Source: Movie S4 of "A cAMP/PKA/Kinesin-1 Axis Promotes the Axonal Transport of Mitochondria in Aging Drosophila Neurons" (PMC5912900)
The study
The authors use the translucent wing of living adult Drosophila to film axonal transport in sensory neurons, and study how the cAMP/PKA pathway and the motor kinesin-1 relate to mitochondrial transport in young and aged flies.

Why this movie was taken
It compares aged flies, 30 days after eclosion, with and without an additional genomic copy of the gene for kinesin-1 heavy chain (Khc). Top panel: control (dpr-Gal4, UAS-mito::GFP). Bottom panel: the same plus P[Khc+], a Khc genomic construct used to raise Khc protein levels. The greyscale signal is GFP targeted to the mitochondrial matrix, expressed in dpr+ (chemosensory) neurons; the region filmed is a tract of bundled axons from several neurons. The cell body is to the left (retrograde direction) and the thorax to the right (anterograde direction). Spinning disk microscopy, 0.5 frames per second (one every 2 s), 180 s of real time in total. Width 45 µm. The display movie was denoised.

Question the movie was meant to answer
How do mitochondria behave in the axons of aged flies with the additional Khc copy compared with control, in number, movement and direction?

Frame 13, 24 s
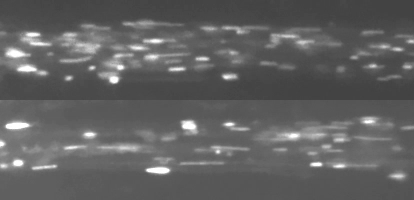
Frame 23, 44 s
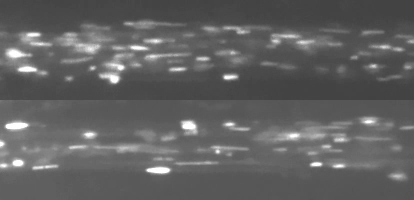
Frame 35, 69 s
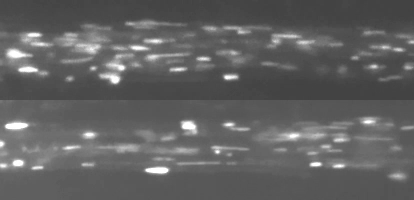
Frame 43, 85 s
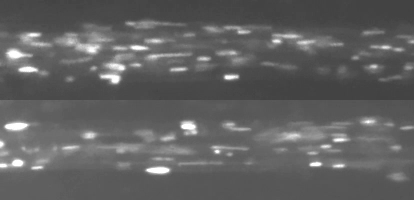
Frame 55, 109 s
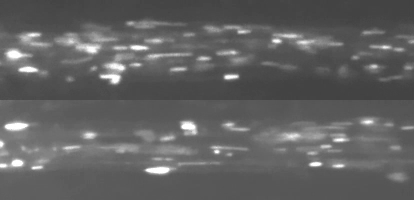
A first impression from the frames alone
A displaced mitochondrion seems to return to its old parking place about 100 s later. Seen: a faint thread segment projects from the soma side of the beaded parked mitochondrion until about 44 s. It slides retrograde at 49-55 s and merges with a blurred long mitochondrion. From about 138 s a thread leaves that spot, slides anterograde, and its rear halts at about 158-166 s very near the original rear position, within a few tenths of a µm once tract drift is allowed for. It then creeps on past the bead. Inference: if it is one organelle, motor excursions can end at a preferred site, such as a local anchor, a calcium or ADP hot spot, or crowding by the parked neighbour. The notes raise a possible return but not the match with the original station. Identity is uncertain because the thread is blurred between 55 and 115 s.

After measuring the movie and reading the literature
A mitochondrion backs up, then returns and passes
In one aged fly nerve with extra kinesin, what is probably a single thread-like mitochondrion left its resting place, slid about 4 µm toward the cell body, came back about 100 s later, hesitated for some 12 s half a micrometre short of where it had been, and then moved on past, so it did not re-park there.

This rests on one event in one fly, and whether one organelle made the whole trip cannot be tested through a blur lasting from 54 to 115 s. With that limit, the movement is real and the claimed return to a parking place is not supported.

A dim thread lies partly beneath a parked mitochondrion with a bright bead. Its soma-side end stays put for 48 s at x = 194.7 ± 0.5 px. At 50-54 s it slides toward the soma, and light beside the bead falls (24.4 to 18.8). It comes to lie over another mitochondrion that had just arrived. After a focus jump at about 115-117 s two threads resolve. The upper ends where the arriving one had stopped (177-180 against 181), so the lower, about 4.3 µm long, is most simply the displaced one; I put this at about 75%. The light beside the bead also changed early with no departure, and ended brighter than it began, so it is supporting evidence only.

From about 139 s the thread runs back. Its rear halts for about 12 s at 156-166 s, 0.5 µm short of the old place after drift correction (0.2-0.5 µm over the spread between reference points; a check, return positions read by hand, ±1 px). It crosses the old place at 169 s, creeps for a few seconds and is about 1.6 µm beyond at the end. Renewed long parking: 0 of 1.

A loose match is easy to get: about one sixth of the return path lies within 0.45 µm of the old rear. Slow-downs are also common. The other two anterograde movers I followed in this panel each slowed to about 0.05-0.06 µm/s for 20-24 s at places where they had not been seen parked. The same test weakens obstruction as the cause, since neither slowed on reaching or crossing a parked mitochondrion, only at or beyond its far edge. In zebrafish axons stationary mitochondria do raise pausing and slow anterograde movers (PMC6579510), so obstruction stays a candidate. The cause of the pause is untested.

The other three movies contain reversals but no clear departure and return to a long parking place, 0 of 3.

The source paper appears to plot the event unremarked: in Fig 4B retrograde run 2:2 starts where anterograde run 1:5 ends. Fig S1G and Table S1 report only numbers, speeds and lengths. In young flies of this system mitochondria hardly ever switch direction (PMC4732301), so the excursion is a modest curiosity. It says nothing about extra Khc. A preferred stopping site stays possible at about 6%.

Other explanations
1. Preferred stopping site or anchor memory (first reader): about 6%. For: the slow zone (-0.65 to +0.30 µm) brackets the old rear. Against: 0 of 1 renewed parking; halt 0.5 µm short; 12 s against at least 48 s; 2 of 2 other movers slow at places where they had not been seen parked. Even if one pause were certain to fall somewhere on the 5.5 µm return path, about 1 in 6 would lie within 0.45 µm of the old place, before counting post hoc choice.
2. Different organelles, i.e. the arriving mitochondrion becomes the 138 s thread and the displaced one becomes the upper thread: about 15-20%. For: frames 27-28 merge all ends. Against: tip at 181 persists as the upper thread's end at 177-180.
3. Transient contact with fusion and fission at 54-138 s: about 5-10%. Frame 27 looks continuous, but overlapping neighbours in a bundle look the same.
4. Focus or drift artefact as the cause of the motion: under 5%. Departure (50-54 s) and return (139-180 s) lie outside the 58-59 focus jump. Drift does limit the claimed match of positions.

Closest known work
PMC6579510 (opened passages) is nearest: zebrafish axons in vivo; mitochondria near a stationary one pause more, anterograde movers slow there, transient direction changes occur. Same: reversal and slowing beside a parked mitochondrion. Differs: other species, millisecond tracking, no return to a former parking place in the passages read.
PMC4732301 (opened passages): same wing nerve; individual organelles hardly ever switch direction at 24 h after eclosion; oscillatory movements prevalent around wing unfolding. Differs: young flies, no site recurrence.
PMC5912900 (source, opened): opposite runs over the same stretch plotted, not linked.
PMC6823667 and PMC4705540 (search abstracts only): crowding; axonal mitochondrial fusion and fission.
Left as new: one probable excursion and return in an aged wing axon with a pause half a micrometre from the old place. Searches on recurrent stopping gave no direct match in titles or openings.

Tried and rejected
Automatic half-height tracking of the returning rear locked onto the bead, so those crossings were read by hand. Drift from one moving patch (blob at x 190) had low correlation and was dropped. Tip tracking in the blur is only approximate. A check failed on an import and part of a check at the image edge; both redone. Obstruction as a firm cause was withdrawn after a check: 2 of 2 other movers did not slow on reaching or crossing a parked mitochondrion, only at or beyond its far edge. Rejected: a splice or repeated frames as the cause of the movement (no zero-difference frames).

